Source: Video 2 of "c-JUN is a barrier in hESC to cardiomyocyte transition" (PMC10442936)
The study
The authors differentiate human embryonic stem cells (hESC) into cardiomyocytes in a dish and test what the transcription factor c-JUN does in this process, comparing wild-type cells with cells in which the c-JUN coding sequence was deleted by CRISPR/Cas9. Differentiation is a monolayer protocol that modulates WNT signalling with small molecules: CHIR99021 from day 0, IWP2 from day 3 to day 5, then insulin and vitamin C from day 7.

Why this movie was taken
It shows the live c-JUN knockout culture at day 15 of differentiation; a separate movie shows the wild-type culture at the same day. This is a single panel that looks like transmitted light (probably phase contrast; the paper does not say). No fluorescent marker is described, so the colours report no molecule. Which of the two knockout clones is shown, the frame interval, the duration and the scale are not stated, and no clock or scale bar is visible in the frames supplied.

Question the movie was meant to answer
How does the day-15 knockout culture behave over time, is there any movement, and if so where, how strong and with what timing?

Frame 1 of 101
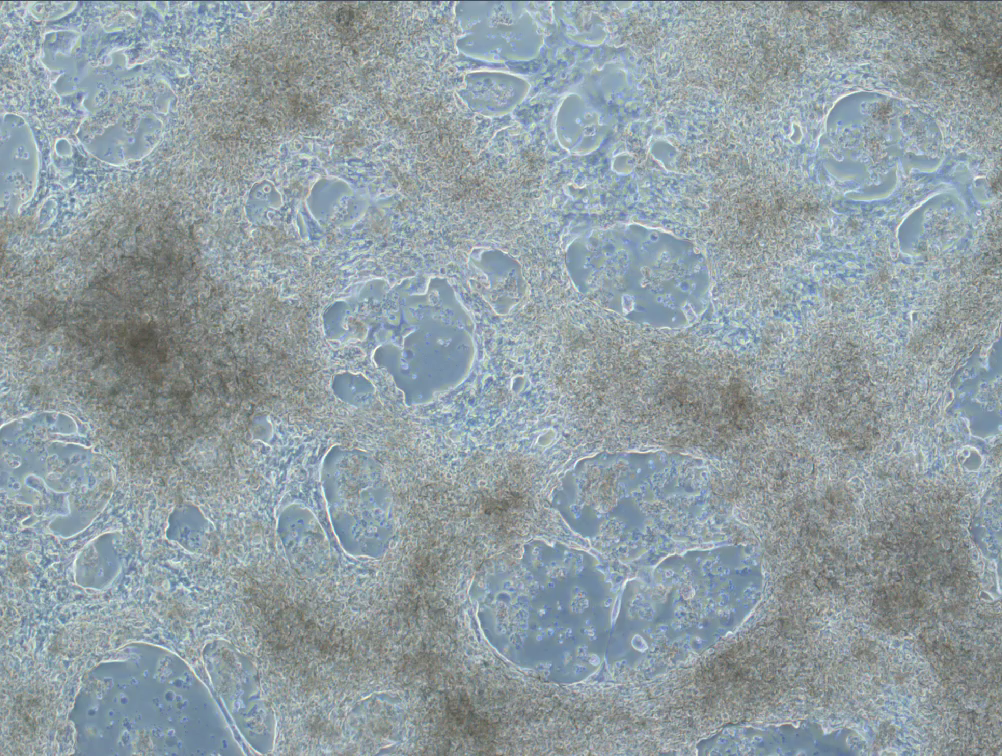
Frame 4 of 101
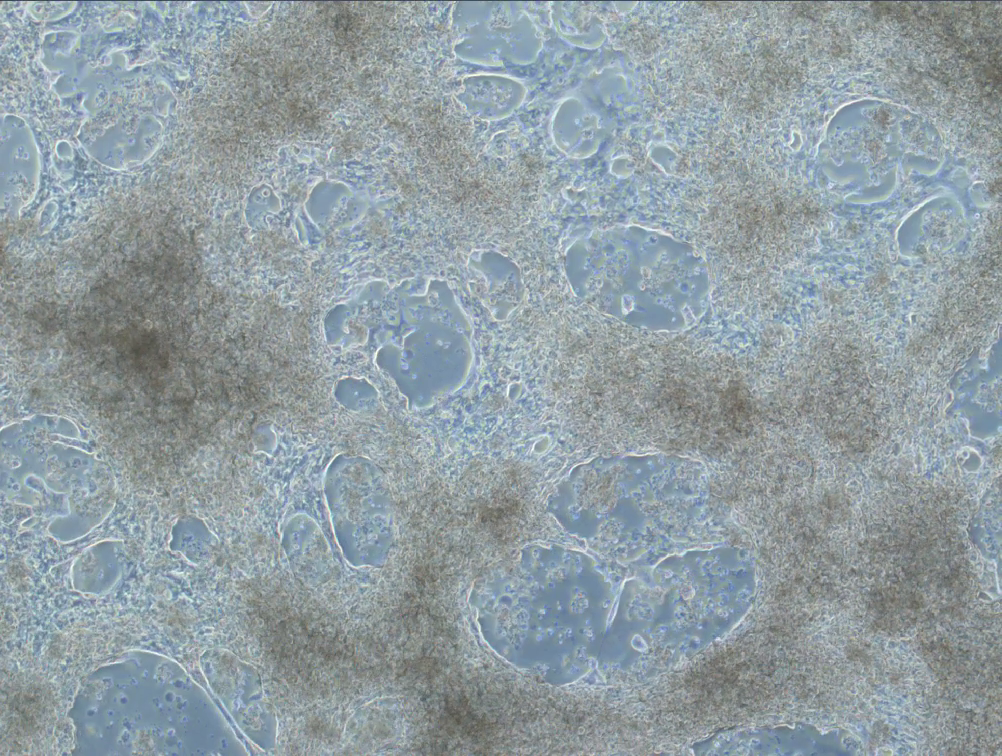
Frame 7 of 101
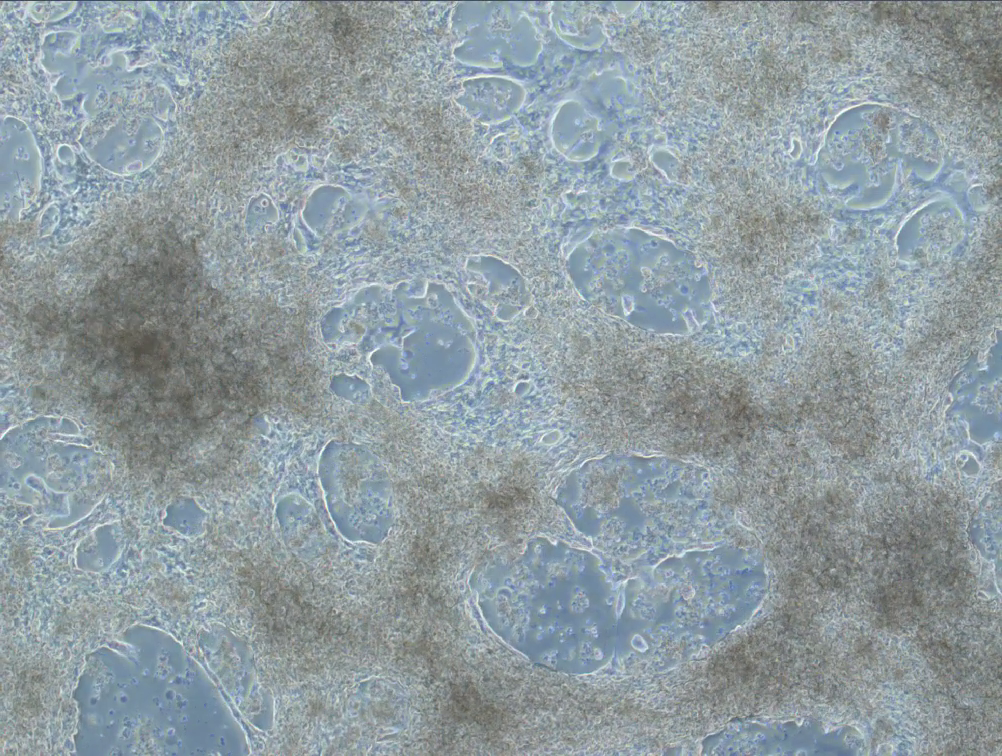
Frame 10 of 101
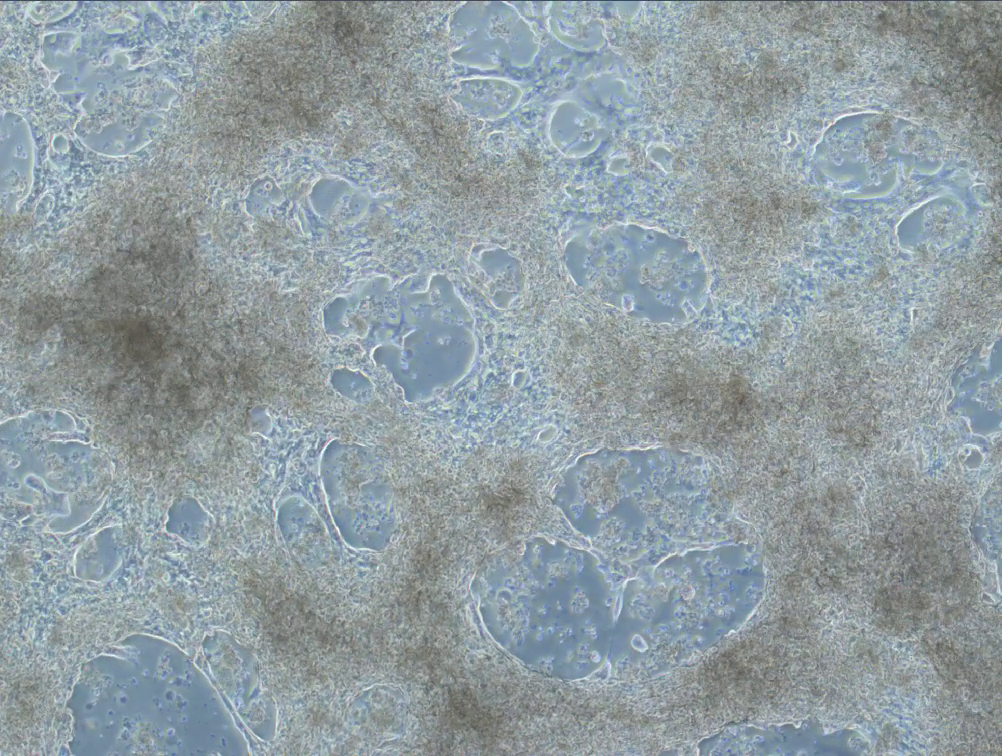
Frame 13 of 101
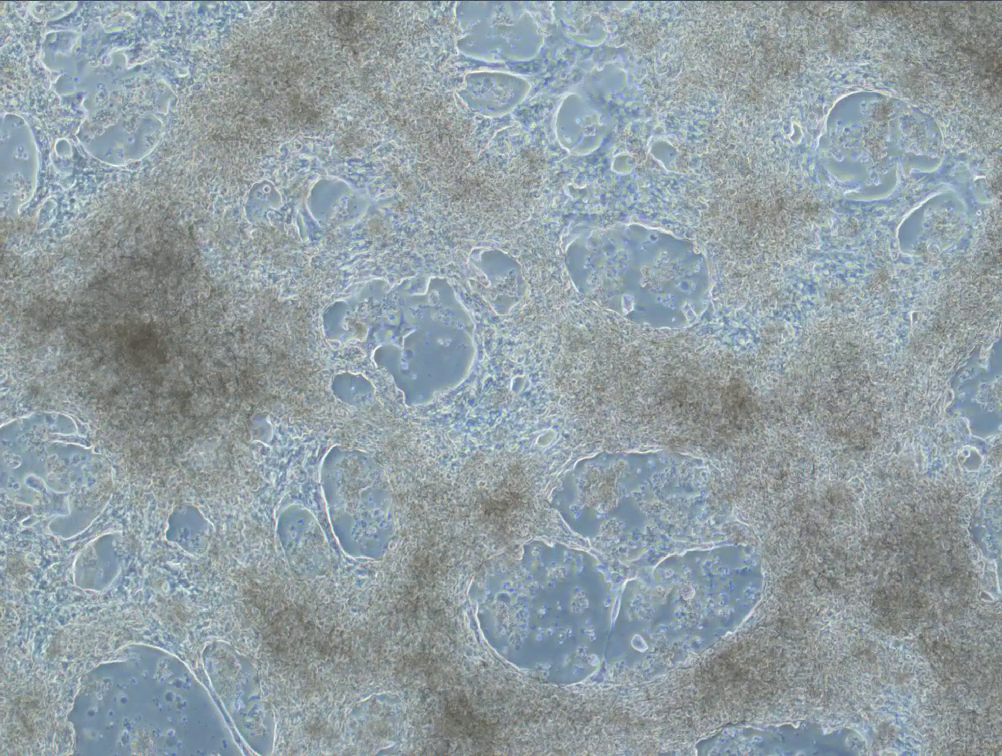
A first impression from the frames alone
Contraction crosses the field over about half a beat cycle, in the same order every time. Frames and earlier notes: the lower sheet and the mound's lower flank shorten first (near frames 6, 18, 29, 41, 53, 65, 77, 90), and the upper field flattens up to about six frames later in a cycle of about 12. Established knowledge: well-coupled cardiomyocyte sheets conduct fast enough that one microscope field normally contracts almost together. Inference: delay as a fraction of the cycle needs no clock, and half a cycle within one field is unusually long. Possible causes are weak or winding coupling through thin bridges between gaps, slow calcium-wave relay, or different electromechanical delays in regions excited almost together. Frame interval and scale are unknown, so no speed can be given.

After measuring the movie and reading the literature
Beating wave sweeps heart-cell sheet bottom to top
In the one knockout heart-cell movie available, all eight beats measured are a band of shortening that sweeps from the bottom of the picture to the top over about half of the time between beats; what drives the sweep was not recorded.

What drives the motion was not recorded, and frame rate, scale and a second knockout field are missing; neither the cause nor any slowness of conduction can be tested here.

What is seen is clear. In all eight beats measured, in the single knockout movie, tissue does not contract together. A band of shortening begins along the lower edge, climbs through the left mound and the middle, and ends at the upper ridges. The delay across the field is 5.1-6.2 frames in a cycle of about 12. Independent block matching gives the same sequence, and relaxation follows in the same order. A synthetic movie in which all tissue shortens at once gives only a 0.2-frame spread, although less than half the tiles could be scored and none in the top row.

The front is not perfect. It jumps by about two frames at one place mid-field, a plane describes three beats less well (R2 0.66-0.74), and two top-row tiles are unreliable. Tissue ahead of the band is often stretched first.

The likeliest cause is a travelling excitation in a mechanically joined sheet, because contraction is brief, shifts row by row, and has ended below before it peaks above. This is inference. Unequal delays between excitation and contraction, or strong tissue holding back weak tissue, could contribute; published sheets show that contraction order can differ from excitation order. The first reader's suggestion of weak bridges between gaps is untested: the mid-field jump would allow it, while net-like cultures of similar shape are reported with more connexin 43.

The delay cannot be tied to loss of c-JUN. The clean band appears in none of three other movies, but those move far less (about 1-2% strain against 10%). Wild-type Video 1 still shows regions shortening at reproducibly different times; Videos 3 and 4 are at the level of shuffled maps. There is one field per condition.

The paper says only that knockout contractions appeared increased, and the authors told reviewers that strength was not measured. The figures opened (1 upper part, 2 and 5) show no timing; the others, judged by legend, concern other experiments and were not opened. The nearest known work already maps label-free contraction waves in stem-cell heart sheets. What is left is one clean, unmeasured example. Voltage or calcium imaging with motion at known rate and scale, over several wild-type and knockout fields and a wider view, would settle cause and speed.

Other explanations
1) Near-simultaneous excitation with a bottom-to-top gradient of electromechanical delay or calcium handling, about 10%: precedent for mismatch in PMC7511828 and PMC9299844; would need an ordered gradient of 5-6 of 12 frames. 2) Mechanical tug-of-war as sole cause, about 8%: pre-stretch and the mid-field jump are for it; nine row medians shifting stepwise are against it, since it predicts about two groups. It may add to the delay. 3) Slow calcium relay instead of electrical conduction, about 5%: cannot be separated by motion. 4) Re-entry with the return path outside the view: a sub-case of the best explanation, perhaps 15%; intervals vary 11-13 frames and no circuit is seen. 5) Artefact, about 2%: drift or shake cannot give local 10% strain; rolling shutter acts within one frame; uneven frame steps (near 13, 36, 49) blur timing by about a frame; time aliasing was not tested and is unlikely for contractions sampled over 2-4 frames.

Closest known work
Nearest: PMC7511828 (opened at passages): phase-contrast motion vectors plus field potentials in hiPSC-CM sheets; excitation propagates unidirectionally, paced contraction and relaxation waves spread from the stimulated site. Same: label-free contraction waves in stem-cell cardiomyocyte sheets. Left as new: a spontaneous, ordered wave taking about half a cycle in one c-JUN knockout hESC field. PMC9299844 (opened at passages): multiphasic, heterogeneous motion on rigid plastic despite uniform action potentials. PMC5940117 (opened at passages): net-shaped cultures beat more vigorously (up to 122 per min) with raised connexin 43; similar morphology; argues against assuming poor coupling. PMC7210299 (opened at passages): conduction and wave breaks in differentiating hiPSC-CM. PMC7070090 (opened at passages; abstract): circulating waves in hiPSC-CM rings. PMC10729424 (opened at passages): c-Jun knockout mouse embryoid bodies beat earlier and faster. PMC4461009 (not opened; abstract): JNK activation, Cx43 loss, atrial slowing. PMC10487143 (opened at passages): no usable speed returned.

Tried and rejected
Whole-frame displacement as timing (mixes passive pull with shortening). First-harmonic phase (noisier than half-onset). Plane-wave fits in V3 and V4: at the shuffled level. Absolute speed: no frame rate, scale only guessable. WT-versus-KO contrast in delay: rejected, one field each, WT strain about nine-fold lower and WT itself staggered. Frame duplication or splicing: no repeated frames. Beat-to-beat rank correlations: computed but not relied on.

